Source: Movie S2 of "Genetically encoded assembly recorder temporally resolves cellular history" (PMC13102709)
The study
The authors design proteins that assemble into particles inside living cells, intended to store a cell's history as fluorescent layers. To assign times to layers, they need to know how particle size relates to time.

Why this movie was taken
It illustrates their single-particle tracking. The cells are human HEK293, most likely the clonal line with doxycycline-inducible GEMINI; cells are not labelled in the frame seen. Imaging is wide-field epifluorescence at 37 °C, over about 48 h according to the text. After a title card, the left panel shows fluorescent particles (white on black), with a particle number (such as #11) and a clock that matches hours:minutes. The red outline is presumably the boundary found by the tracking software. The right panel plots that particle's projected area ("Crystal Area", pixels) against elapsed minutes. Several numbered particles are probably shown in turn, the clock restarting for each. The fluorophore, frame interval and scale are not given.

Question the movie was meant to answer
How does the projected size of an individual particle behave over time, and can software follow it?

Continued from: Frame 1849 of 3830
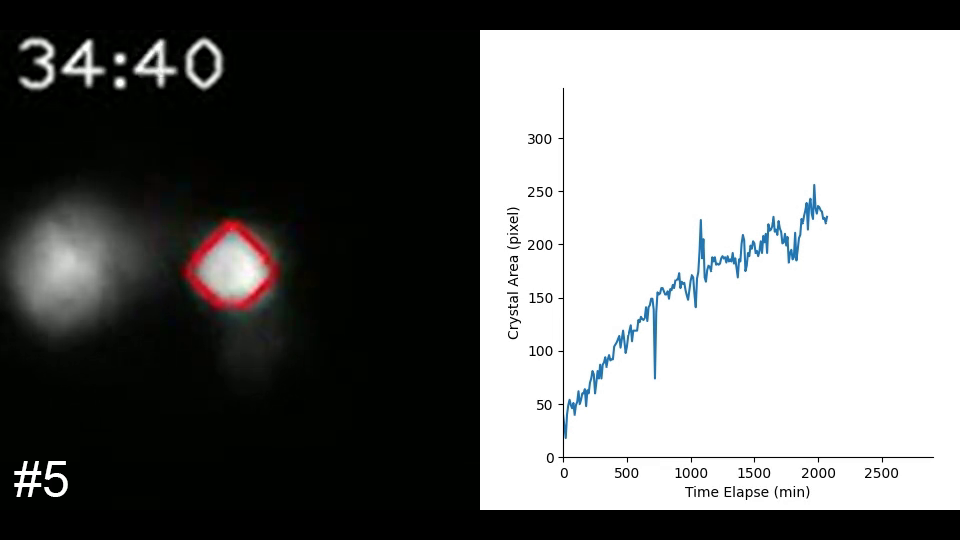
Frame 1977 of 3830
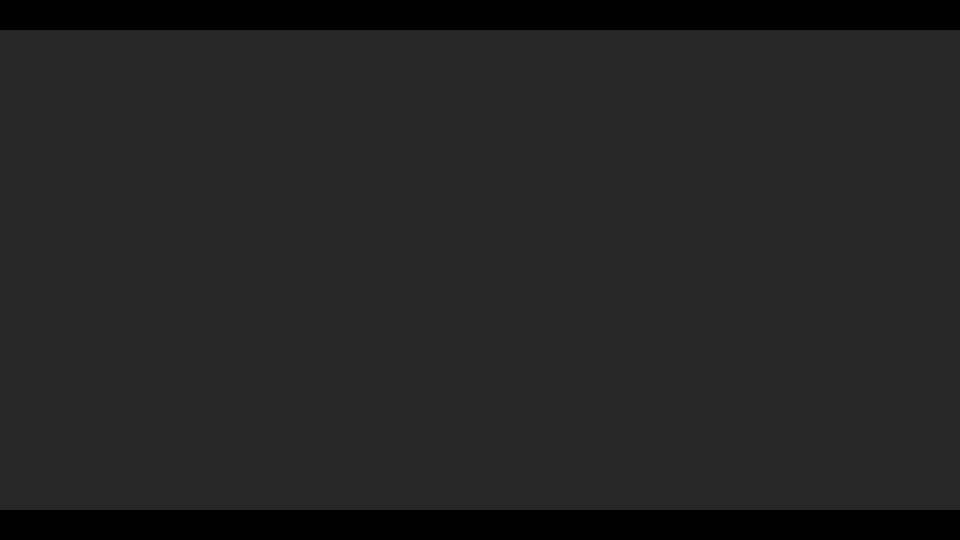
Particle #5 keeps its accumulated GEMINI protein to the end of its track but adds little more. Its area fluctuates around 215–260 pixels from about 37 to 43 h, then reaches 255–265 near 46 h, a rise barely beyond the scatter. For a compact particle, volume gain since 34:40 is at most about a third of the early rate and could be nearer a tenth. My reading of a sustained supply therefore looks too generous, and late dwindling, as in #2–#4, is more likely.

A dimmer centre inside a brighter rim appears at 37:30 and 43:20, when the outline is blunter, but is absent at 40:30 and faint at 46:20. An indented face turning toward the lens, or a focus change, fits this better than a time layer.

The dim companion, blurred at 35:40, is sharp again by 36:40 but farther away than before; it later comes closer, then retreats, which weakens the case for a shared cell. The blurred bright neighbour is gone by 36:40, probably carried out of view.

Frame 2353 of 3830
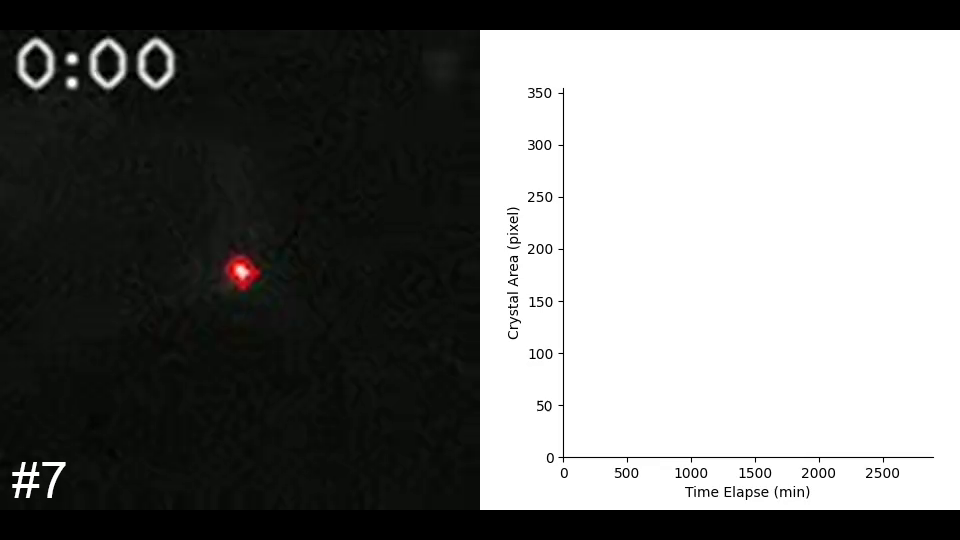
Particle #6 sustains GEMINI uptake better than most earlier particles, its area rising from about 30 to 170 pixels by 17 h and roughly 285 by 43:30. For a compact particle, volume gain starts slowly, holds steady from about 4 to 17 h and eases by about a quarter to 25 h. It is roughly halved to 35 h and then appears to recover to about two-thirds of its best rate, so late dwindling of subunit supply is not equally deep everywhere. Supply may have rebounded, but a turn from the rounder view at 26:00 to diamonds at 34:50 and 43:30, or brightening, could contribute. At 22:10 and again near 36 h the outline cuts out a bright corner of the particle, so the threshold also costs some area.

A faint dark centre at 34:50 gives way to bright opposite corners at 43:30, again favouring orientation or facet effects over a time layer. A much brighter neighbour lies against #6 at the start and has left by 6:40. A dim companion then moves around #6, retreats and returns by 22–25 h. It broadens yet stays faint, so a shared cell with one dominant assembly is plausible but unproven.

Particle #7 has already nucleated at 0:00, a tiny spot amid faint haze that may include free subunits.

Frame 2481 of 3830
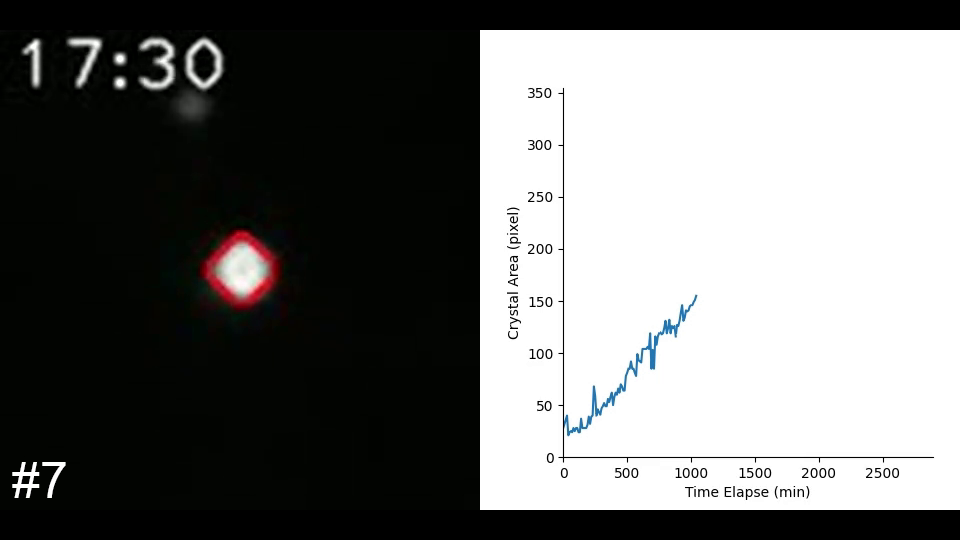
Particle #7 takes up GEMINI protein slowly at first, then at a fairly steady pace. Its area stays near 25–30 pixels for about three hours, then climbs to roughly 155 by 17:30. For a compact particle, volume gain steepens until about 7 h and changes little afterward, apart from scatter. At 1:50 and 2:50 faint haze forms a rounded, then tapered, cell with a darker oval centre, probably soluble GEMINI protein around the nucleus, and #7 lies within it. Subunits are therefore present during the slow start, so a tiny surface may be what limits docking, though supply may also start low, as suggested for #4 and #6. Optical blur could also set a minimum apparent area, so the earliest layers may be the hardest to time by size. The haze fades from view by about 5 h, through uptake or display scaling.

The spike near 4 h and dips near 11.5 h reverse quickly, probably segmentation faults. #7 becomes a clear diamond, while a bright neighbour passes by and leaves view by about 11:40, probably carried by another cell. A large diamond with one brighter corner is nearby at 14:30 but gone by 17:30; it may be the same particle returning. Its straight sides again favour an ordered lattice.

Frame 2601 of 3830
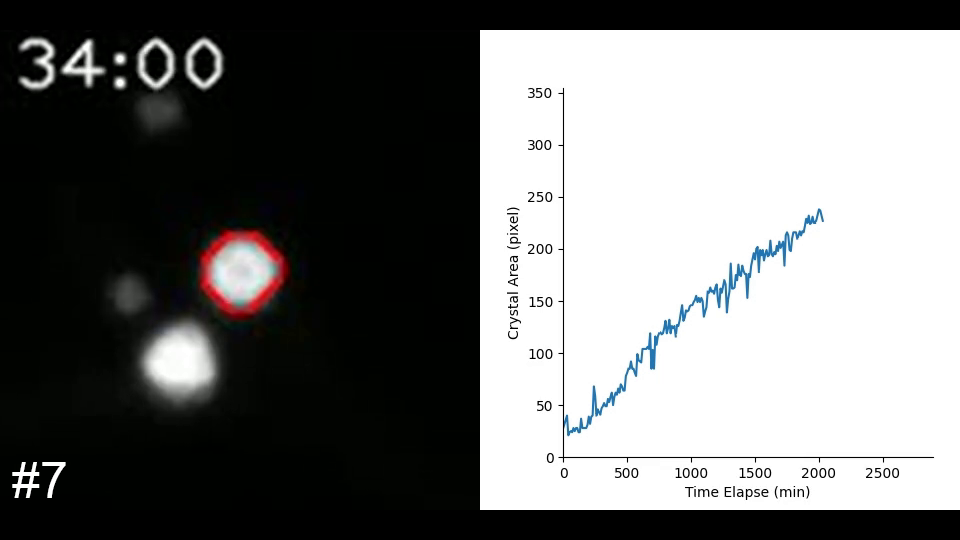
Particle #7 is still taking up GEMINI protein, only a little more slowly, its area rising from about 150 to 230 pixels between 17:30 and 34:00. For a compact particle, the volume gain is roughly 80–90% of the rate between 7 and 17.5 h, so subunit supply has eased little if at all. This is even milder than the slowing of #6. The gain comes in uneven stretches, flatter near 18–21 and 26–29 h, but these barely exceed the scatter and need not mean pulses of synthesis.

A large bright particle repeatedly enters and leaves, and lies close to #7 by 34:00 without visible contact. A dim companion stays near it, while another stays around #7, so two neighbouring cells may each hold one dominant assembly. The large particle shows a bright spot at 23:20 but straight, square edges at 32:00, and #7's internal pattern changes too. Turning facets explain both better than time layers do.

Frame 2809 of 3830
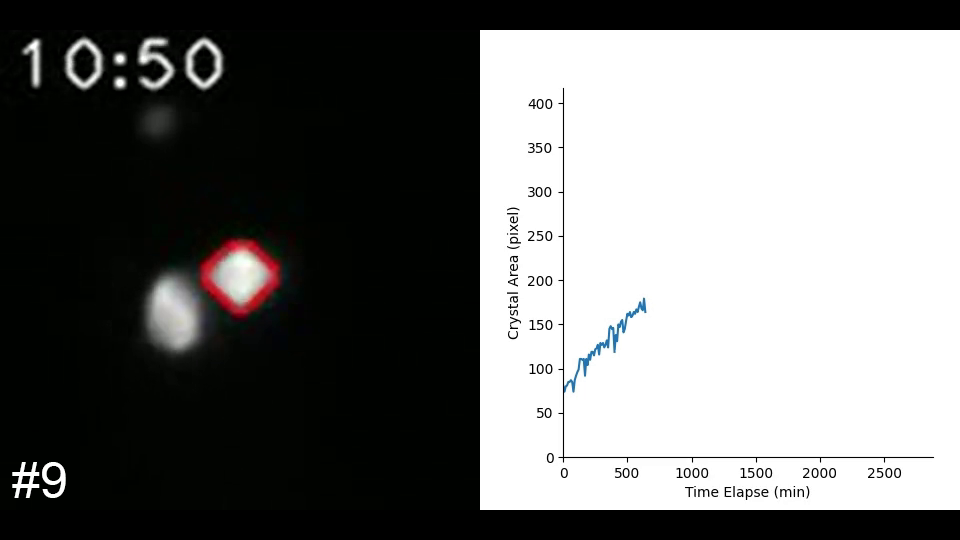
Particle #7 keeps its GEMINI protein to the end of its track and still adds some, its area rising from about 230 to 260–265 pixels by 47:30. For a compact particle, volume gain is about half the rate between 7 and 17.5 h, so subunit supply has probably dwindled, but only late. The dip to about 190 pixels near 39 h recovers within hours and is unlikely to be disassembly. At 38:50 faint corners project beyond the outline, direct evidence that thresholding can miss part of a particle. Its interior shifts from a bright centre to a diagonal band, again favouring facet orientation over time layers.

Particle #9 starts larger, near 75 pixels, so it probably nucleated earlier or grew faster beforehand. It reaches about 165–175 by 10:50, with near-steady volume gain at a pace slightly above #7's middle phase and no slow start. A bright, oblong neighbour lies close at 10:50 without visible fusion; it is probably the one seen on the other side at 1:00, which passes below #9 and returns from about 7 h.

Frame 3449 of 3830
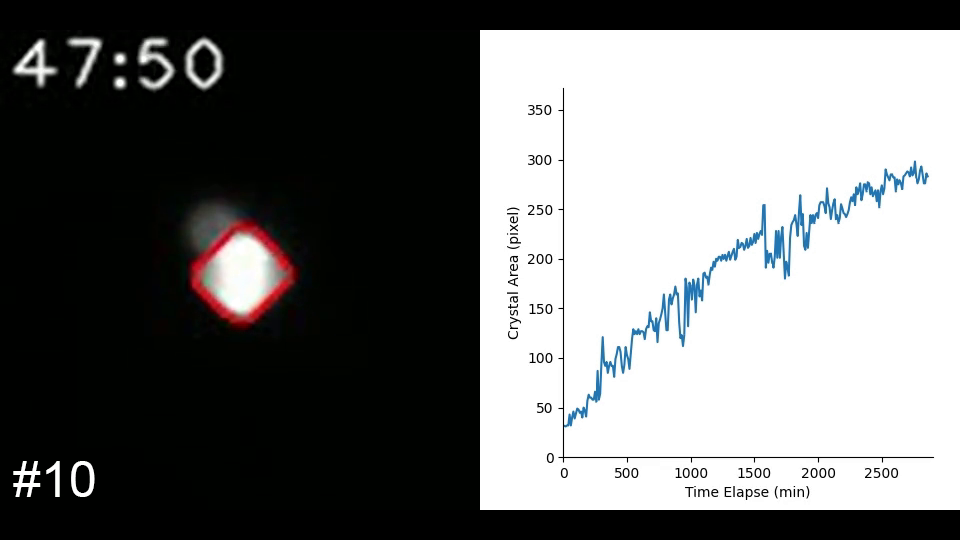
Particles #9 and #10 both keep accumulating GEMINI protein for about 48 hours, slowing late. #9 rises from about 170 to 310 pixels, with an abrupt step near 20 h that may be refocusing or a threshold shift. For a compact particle, its volume gain eases after 11 h and falls to between a fifth and a third of the early rate by the last 11 h. #10 grows from about 30 to 285 pixels, with a modest start of about 4 h, near-steady volume gain to about 21 h, and roughly two-thirds of that rate afterward. Dwindling subunit supply fits both, but #10 only mildly.

#10's dips near 15 and 26–30 h recover. At 27:30 faint edges lie outside its outline, so thresholding probably contributes, not disassembly. A bright central band appears in its diamond views at 14:50 and 47:50 but not in the rounder views between, so facet orientation explains it better than layering.

Near 5 h #10's outline briefly spans part of a bright neighbour. By 6:00 two bright assemblies beside #10 form a dumbbell that moves as one until about 9:00, so separate assemblies can touch and travel together; whether they join is unproven. A dim companion circles #10 from 14:50 and overlaps it by 47:50 without proven fusion. Staying close for 33 hours supports a shared cell.

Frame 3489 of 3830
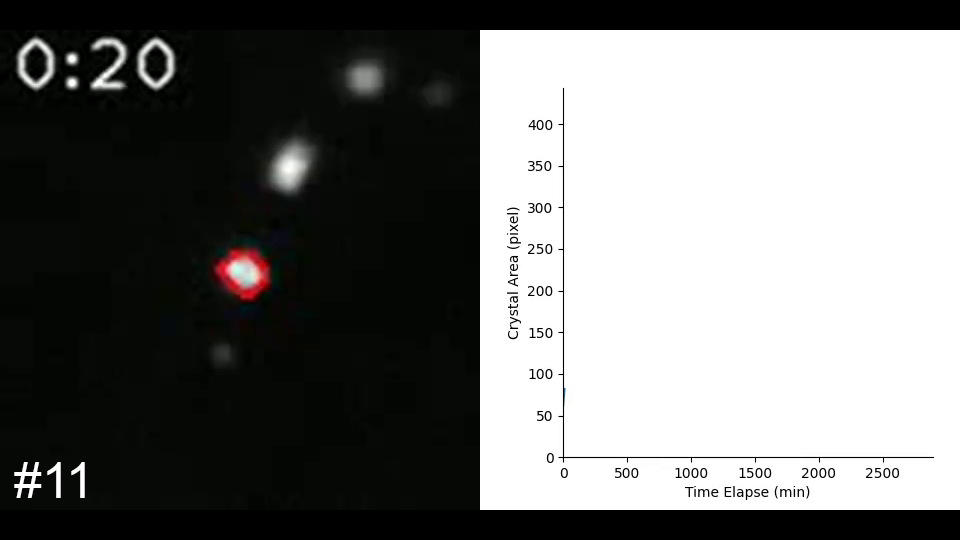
Particle #11 has already gathered a good amount of GEMINI protein when its track opens, so its nucleation, like that of the others, went unrecorded. It is compact at 0:20, with a plotted area of about 60 to 80 pixels. That resembles #9's start and is well above the roughly 30 pixels of #3 or #10, so #11 probably nucleated earlier or grew faster beforehand. The rise of about 20 pixels within 20 minutes would mean volume growing by about half for a compact particle. The outline settling is more likely than such rapid docking of subunits.

A bright, oblong neighbour is similar in size to #11, while three other assemblies are dimmer. Staggered nucleation or unequal expression between cells could produce this spread, but focus may contribute and no cell boundary shows which particles share a subunit pool. Little haze surrounds them, so free subunits may be scarce or simply too dim to display. Growth cannot be judged yet.

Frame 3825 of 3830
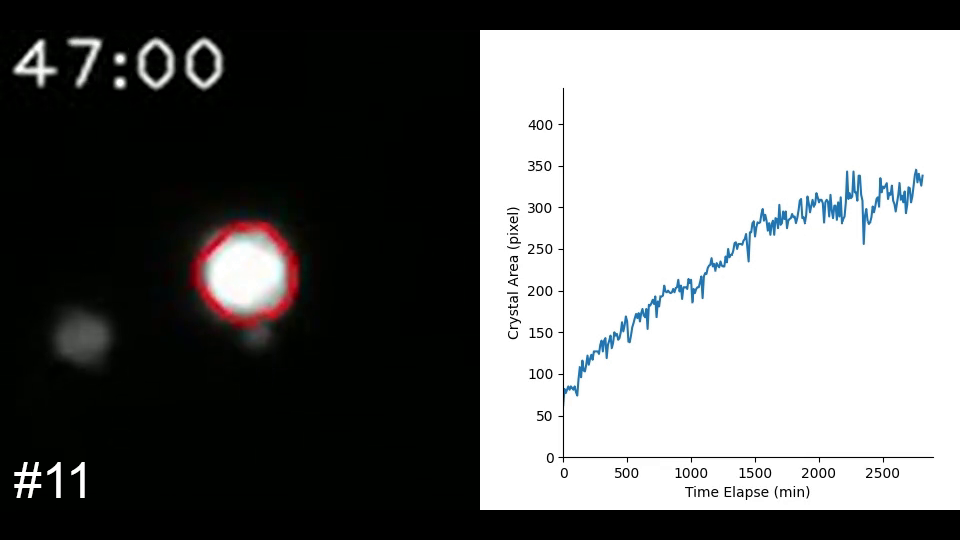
Particle #11 takes up GEMINI protein quickly for about a day, then much more slowly, ending among the largest particles followed. Its area goes from about 80 pixels to 285 by 26 h, but only to roughly 325 by 47 h. For a compact particle, volume gain is fairly steady from 2 to 26 h, then falls to about a third, so subunit supply has probably dwindled here too. The jump near 2 h is too abrupt for ordinary docking and is probably a focus or threshold change.

#11 looks square at 31:30 and 39:10 but nearly six-sided at 23:40 and rounder at 47:00, as a turning cube-like crystal might. A faint edge escapes the outline at 39:10, so the brief dip then is probably segmentation.

Two dim assemblies stay nearby, one squarish, the other touching #11 at 47:00 without proven fusion. Across the tracks, size records accumulated protein reliably but elapsed time only approximately, especially late.

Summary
HEK293 cells make designed GEMINI subunits that join existing assemblies, so each particle accumulates the protein its cell supplies. The movie follows ten particles in turn (#1–#7 and #9–#11), each for about 47–48 hours. All had already nucleated when tracking began, at roughly 20–80 pixels, so nucleation was not recorded.

In nine tracks the plotted area agrees with the drawn outline. In #1 it does not: the outline starts smaller than the curve, ends about a quarter larger and shows no dip near 42 h, so that curve should not be used. The nine reliable curves rise fastest over the first 12–26 hours, reaching about 150–285 pixels, then slow and end near 240–335. A surface advancing at constant speed would make area curve upward, but these curves bend downward. For compact particles, volume gain is often nearly steady at first, as a steady subunit supply would give, and in the last 12 hours is anywhere from about a tenth (#2, #5) to two-thirds (#6, #7, #10) of the early rate. The outlined particle #1 barely slows. Supply has probably dwindled, but unequally.

Short dips and spikes recover too quickly for likely disassembly. Thresholding that misses visible edges, focus, turning and a momentary switch of target explain them better. Early haze sometimes outlines a cell around a darker, probably nuclear, oval (frames 484, 2374). Later cell boundaries, free-subunit levels and time layers are not resolved.

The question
The movie answers partly. Projected area rises with time in every track, steeply at first and then flattening, and software can follow single particles for about two days (frames 813, 1191, 2696, 3074, 3452, 3823). Size is therefore a useful early clock but a coarse late one: #2 scatters over about 215–275 pixels while adding little (frame 778). Pace also differs: the nine reliable tracks reach 200 pixels between about 14 and 28 hours, partly because some start larger. Tracking falters briefly: #2's outline probably jumps to its dim companion (frame 484), #5's distorts in a blurred view (frame 1730), #10's spans a neighbour (frame 3144), and #1's curve does not match the particle shown (frames 393–400). Nucleation time, three-dimensional volume and true growth law remain unmeasured, and the ten displayed tracks may be selected examples.

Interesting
1. Bright particles often keep much dimmer companions nearby; #10's stayed for 33 hours (frame 3449). For #2, haze outlines one cell containing both the particle and its companion (frame 484). One assembly may capture most of a cell's subunits, as in competitive crystal growth. Several crystals per mammalian cell are common for another protein [PMC4674680]. Moderate confidence in shared cells, low to moderate in competition: defocus also dims particles. Test with a membrane marker and z-stacks, comparing growth in cells holding one or several particles.

2. Late slowing is common but uneven (#2 and #5 strongly, #6, #7 and #10 mildly, the outlined #1 hardly). Expression, dilution by division or competition could set it. In the companion population movie, displayed particle fluorescence also levels off after roughly a day or slightly more, though display scaling may contribute. Moderate confidence in slowing, low in cause. Test by measuring free subunit and division per cell, then changing doxycycline late.

3. Outlines alternate between square or diamond and rounder, and dark centres or bright bands come and go with them (frames 1912, 3449). Turning, faceted crystals could mimic or obscure recorded layers. Fairly confident of facets, moderately of the optical explanation. Test with electron microscopy for lattice order and confocal stacks of particles with deliberately timed layers.

